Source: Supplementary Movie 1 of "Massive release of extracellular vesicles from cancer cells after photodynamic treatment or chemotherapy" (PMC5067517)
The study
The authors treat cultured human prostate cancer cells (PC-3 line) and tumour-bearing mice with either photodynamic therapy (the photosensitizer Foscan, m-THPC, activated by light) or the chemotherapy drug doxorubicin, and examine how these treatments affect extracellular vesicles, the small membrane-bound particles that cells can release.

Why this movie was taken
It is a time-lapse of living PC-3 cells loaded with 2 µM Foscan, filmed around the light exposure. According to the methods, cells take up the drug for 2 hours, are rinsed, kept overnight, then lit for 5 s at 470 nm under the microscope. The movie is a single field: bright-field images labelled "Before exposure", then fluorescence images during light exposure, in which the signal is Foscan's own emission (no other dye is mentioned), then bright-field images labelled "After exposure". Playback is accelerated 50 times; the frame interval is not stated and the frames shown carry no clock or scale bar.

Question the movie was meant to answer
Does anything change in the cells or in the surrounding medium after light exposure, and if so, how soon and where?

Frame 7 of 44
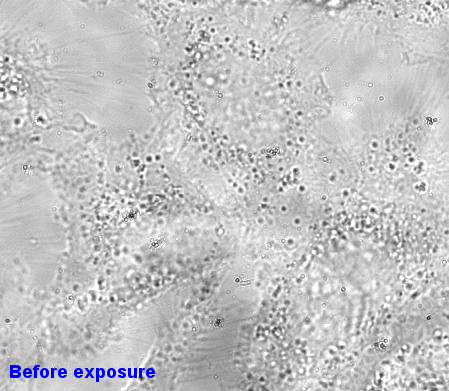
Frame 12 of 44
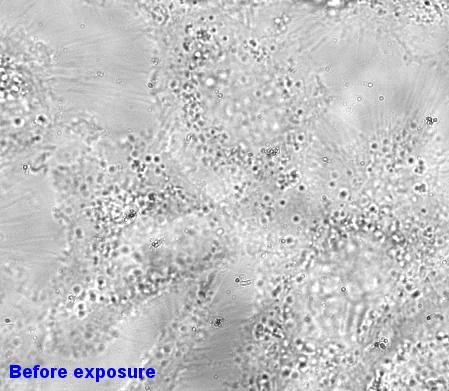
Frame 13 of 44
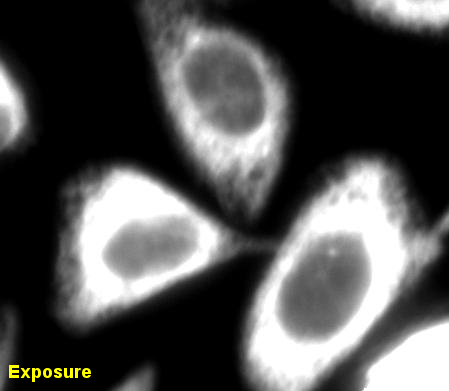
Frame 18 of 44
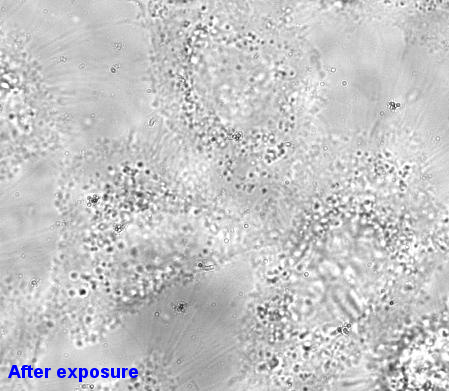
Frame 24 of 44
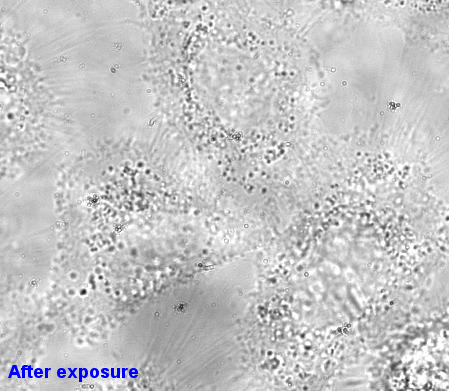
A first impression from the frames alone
Organelle movement nearly stops in the central cells while the left-edge cell's granules stay mobile. Seen: before light, perinuclear granules rearrange from frame to frame. From about frames 18-19 the central cells' granule pattern stays almost fixed, while granules at the left-edge cell keep shifting. The difference within one field argues against a shorter frame interval as the whole cause. Known: Foscan favours internal membranes, and singlet oxygen damages nearby targets. Inference: motors, microtubules or ATP supply fail before cell shape does. The arrest may be a separate early photodamage state, distinct from rounding and blebbing. Left-edge movement could instead be passive, carried by a retracting body.

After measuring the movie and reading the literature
Light on drug-loaded cells slows internal granule traffic
After a light flash, granules in three of three central drug-loaded cancer cells shuffle much less than before, an effect the same laboratory had already measured and linked to loss of microtubules, while one shrinking cell at the edge of the view keeps moving.

Living PC-3 cells constantly shuffle their granules. In this movie that shuffling is plain before the light and strongly reduced after it in three of three central cells. The controls that would settle the cause, lit cells without drug and loaded cells without light, are not in the paper's movies, and the frames carry no clock.

The file holds 12 frames before light, one fluorescence image repeated five times, and 27 frames after. Specks fixed to the optics could fake stillness, so they were masked. Linked granules then stepped 0.66 px before and 0.30 px after in the top cell, 0.71 and 0.34 in the left-middle cell, 0.70 and 0.44 in the right cell; in each, every frame pair before moved more than every pair after, also with another spot threshold. Relative motion of neighbouring granules fell about 7-, 6- and 3-fold. Noise alone gives 0.13 px, so the freeze is incomplete, least so in the top and most so in the right cell. It is present at once and does not recover.

A shorter interval would need different factors for cells in the same field, and free particles in two clear areas lose their pattern between frames about as fully as in Movie 2. Two other areas were less clear, so this is a soft bound. Blurring does not imitate the arrest. Two results cut the other way: the top cell was already slowing slightly before light, and Foscan brightness does not rank the cells by arrest.

One left-edge cell differs. Its upper part retracts at 0.69 px per frame and keeps a residual step of 0.59 px. Smooth deformation, affine or quadratic, does not remove it, while the same retraction imposed on arrested cells is removed cleanly. Blebbing, rounding out of focus and mislinked spots remain possible in a cell cut by the frame with about 26 spots. A sparser left-edge region below it partly slowed.

The source paper uses the movie only for vesicles in the medium, and the figures and supplements that show this experiment contain no measure of granule motion. The same laboratory had published the arrest in 2013 with the same line, drug and light dose: tracked endosomes lost directed motion and purified microtubules fell apart within seconds. Microtubule loss in this field is therefore a well-founded inference, not something seen. The finding is real and already known; the divergent neighbour is one unreplicated cell.

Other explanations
1. Shorter interval after light, about 7% as main cause. For: no clock. Against: the rescaling needed differs within one field (top 5-6, left-middle 5.5-9, right 2-4, left-edge 0.4-1.0), though the left-edge cell may have changed its own speed, so the cleaner evidence is the spread among central cells. Free particles decorrelate between frames in two clear areas (0.06-0.11) about as in Movie 2 (0.09; 40 frames over 40 s), a soft bound on weak signals. A third medium area gave 0.26 and a left one 0.35, less clear-cut, probably from fibres or cell edge.
2. Focus change at the gap, about 3%. Tested: blurring all frames by up to 2 px leaves before-light steps at 0.64-0.77 px and after-light at 0.37-0.54 in the central cells; blur does not create the arrest. Gaussian blur is only a stand-in for defocus.
3. Fixed specks faking stillness, under 1%: masked, effect remains.
4. Light alone, about 3%: untestable here; the 2013 paper included drug-free cells lit for 20 s, but I read only captions and text, not the plotted value.
5. Slowing already under way before light (cooling, medium change), about 2%: trend in 1 of 3 cells, but a clear step at the gap in 3 of 3.
6. Left-edge cell spared through low uptake, about 10% for that cell: its signal (165) lies between the top (130) and the others (190-196), with only its edge in view.
7. Left-edge cell keeps true organelle transport, about 20%.

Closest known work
PMC3874004 (opened; 2013, same laboratory). Same: PC-3 cells, m-THPC, 5 s light, 7.5 J/cm2, dark endosomes tracked before and after, large loss of motion, attributed to microtubule depolymerization and loss of motor-driven transport. Differs: endosomes loaded with magnetic particles, calibrated 10 fps for 100 s, nocodazole, drug-only and light-only controls. Left as new: only that one retracting neighbour in the same field does not slow; not found in the passages I read.
PMC2376781 (abstract only): Foscan in ER and Golgi, little in lysosomes, in MCF-7; localisation, not motion.
PMC7563359 (abstract only): talaporfin PDT and tubulin/actin dynamics in endothelial cells; other drug and cell type.

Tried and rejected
First debris mask covered 88% of pixels; its numbers were discarded and the mask remade. Empty-background correlations do not serve as an arrest test: few features plus ruffles before light. The lower-right rounded cell is a poor control: mostly surface blebs, little seen before light. Foscan brightness does not predict arrest: the dimmest central cell arrests as much as the left-middle and more than the right. Blur as the cause failed. Quadratic deformation did not explain the left-edge residual. Movie 3 has no before phase.

